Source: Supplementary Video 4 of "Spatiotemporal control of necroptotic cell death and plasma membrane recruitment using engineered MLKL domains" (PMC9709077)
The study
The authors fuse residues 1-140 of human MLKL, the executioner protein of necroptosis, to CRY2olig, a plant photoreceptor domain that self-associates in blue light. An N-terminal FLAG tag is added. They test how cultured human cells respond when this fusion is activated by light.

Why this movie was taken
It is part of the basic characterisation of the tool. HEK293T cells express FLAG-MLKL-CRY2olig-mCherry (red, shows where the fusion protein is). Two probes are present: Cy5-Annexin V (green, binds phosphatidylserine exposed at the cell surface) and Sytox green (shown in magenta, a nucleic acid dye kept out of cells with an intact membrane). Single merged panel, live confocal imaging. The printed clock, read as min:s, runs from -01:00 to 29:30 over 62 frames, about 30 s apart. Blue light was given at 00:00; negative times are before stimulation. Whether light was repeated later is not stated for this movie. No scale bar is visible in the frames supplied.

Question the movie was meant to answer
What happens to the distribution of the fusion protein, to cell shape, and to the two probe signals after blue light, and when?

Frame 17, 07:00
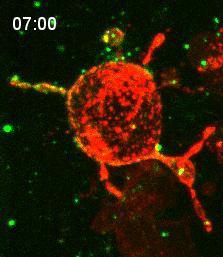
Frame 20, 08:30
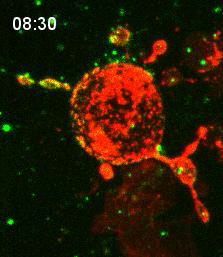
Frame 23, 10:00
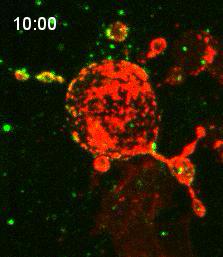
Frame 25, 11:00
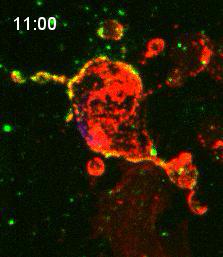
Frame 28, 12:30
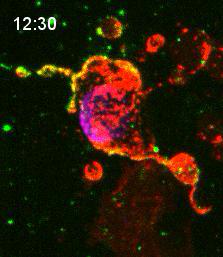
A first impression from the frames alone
The rim breaks into Annexin V-positive, fusion-rich patches about two to three minutes before collapse, on the side where dye later enters. Frames: the left rim is continuous at 07:00, granular by 07:30-08:00, and a row of separated patches by 08:30-10:00. Annexin V sits on the patches rather than in the gaps. The body then collapses at 10:00-10:30, a free-ended strand remains on this side, and Sytox first appears inside the lower-left margin at 11:00. Known: MLKL hotspots are described in natural necroptosis. Inference: clustering may turn the membrane into stiff fusion-rich islands separated by weaker, fusion-poor membrane that tears. Rupture would then depend on how the domains are arranged and not only on how much fusion is bound. Local folding or budding could look the same.

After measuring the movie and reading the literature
Killer protein patches the membrane before it bursts
In the one cell that could be measured, the light-activated killer protein on one stretch of the cell's edge gathered, over about three minutes before the cell burst, into patches that also carried more exposed 'danger' lipid than the gaps, but whether the gaps are where it tore could not be tested there, and the two faster movies speak against it.

What cannot be shown comes first: whether patches or gaps decide where the membrane tears. That needs a neutral membrane dye, 1 s frames with Annexin V, and many cells; none exist here. The nearest test available, the paper's two 1 s movies without Annexin V, went against gap-tearing in 2 of 2 cells.

When MLKL's executioner domain is driven to the membrane by light, the cell rounds, exposes phosphatidylserine and bursts. The first reader saw the left edge of this cell turn from a line into patches before the burst and proposed that the gaps tear.

The patches are real in this one cell. Patchiness of the fusion along the left rim rises to collapse in three unwraps (0.17 to 0.38; 0.21 to 0.42 from 06:30; 0.14 to 0.31). Annexin V on fusion peaks goes from 93 to 119 while gaps go from 51 to 37, frames 17-22, beyond the at most 47 found inside the cell at saturated red. Evidence against a clean story: mean Annexin and fusion fall in all three left-rim boxes, as swelling or a focus change would give; a contour drawn from green alone shows no Annexin trend until the last frame; and the right rim is patchy all along (0.25-0.45). Sytox appears first on the left, but the nucleus is pressed there, so the hole is not located.

In Movie 7 the rim opened in an average-to-bright, saturated stretch, while its dimmest fifth stayed closed. A small notch beside the tear means a narrow gap is possible. In Movie 8 the largest opening was also in a bright stretch, although smaller losses included dim places. Clusters are not sufficient for death: one cell of the non-killing variant clusters and recovers, and a surviving cell in Fig 3A carries patchy Annexin V.

The most likely account is ordinary cluster maturation seen edge-on, with Annexin V highest at clusters; folding, budding and swelling may contribute. Fig 3B already plots discrete FLAG-MLKL rim peaks with the repair protein CHMP4B; repair in this cell is untested, as is any causal role of the patches.

MLKL hotspots with nearby Annexin V sites and a single-site blowout are known from natural necroptosis (PMC7305196), and light-driven hotspots are known (PMC11967802). What is left is a minutes-scale, two-colour sequence in one cell: a new case of a known kind.

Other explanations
(a) Gap-tearing (first reader), about 0.1. Needed test: tear position against gaps. It cannot be done in the main movie (30 s steps) and went against the idea in 2 of 2 cells filmed at 1 s. Movie 7: opening at 3-12 degrees, pre-tear rim intensity percentile 0.41-0.92, in rim that looked continuous but is saturated; the dimmest fifth (48-102, 135-165 degrees) kept its signal (post/pre 1.10). Movie 8: largest loss at 333-336 degrees, percentile 0.79-0.83. For the idea: a small notch borders the Movie 7 tear (1853 at 0 degrees against 2411 and 2373 on either side); smaller Movie 8 losses include dim places (114 degrees percentile 0.10, 141 degrees 0.22, post/pre 0.78-0.81); clipping hides narrow gaps; in the main movie the torn side is patchy. (b) Folding or budding of Annexin-positive bubbles, about 0.35, overlapping. For: two rows of patches at different depths, f20-23. Against: no patch is seen leaving. (c) Swelling or focus shift giving a grazing view, contributes, about 0.35. For: all left zones dim. Against: Annexin on red peaks goes 93 to 119 while gaps go 51 to 37. (d) Noise or compression alone, below 0.05: two channels, many frames.

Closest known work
Nearest: PMC7305196 (opened, passages read). Natural necroptosis in HT29: MLKL forms micron-sized hotspots, Annexin V sites appear in their vicinity, then a single-site 'membrane blowout' 1-3 h later. Same: hotspot, Annexin V, local rupture. Differs: endogenous MLKL, hours, and it proposes damage at hotspots, not gaps. What is left as new: only the minutes-scale two-colour sequence on one rim of one light-driven cell. PMC11967802 (opened, passages): light-driven MLKL hotspots needed for death; no gap map in what was read. PMC8438606 (opened, passages): LiPOP1 recruitment, Annexin V rise, necroptotic bubbles. PMC6551822 (opened, passages): phosphatidylserine exposed before permeabilisation. Not opened, abstracts only: PMC5501695 (same point) and PMC12779560 (SIGLEC12 mediates final rupture downstream of MLKL). Searches for tear site against clusters found no direct match.

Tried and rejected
Whole-cell segmentation leaked into the lower neighbour, so the lower rim was not used. One rim function for Movies 1 and 9: Movie 9 CV was 0.33-0.44 with no change on clustering, so it failed its positive control and the Movie 1 values are weak too. These are mixed. Movie 1 cell 1: right side 0.12 to 0.42 before collapse on that side, with the contour radius changing 22 to 33; its left side fell 0.46 to 0.35. Cell 2: left side 0.23 (f18) to 0.33 (f24) and 0.45 (f26), right side 0.27 to 0.20 then 0.37. The annexin contour drawn from green alone showed no trend. Patch matching f23 to f24 was ambiguous. A Movie 7 loss at 234 degrees (ratio 0.46, percentile 0.34), the largest in that list, lies at the upper process where the profile already drops out before the tear; treated as a contour error.

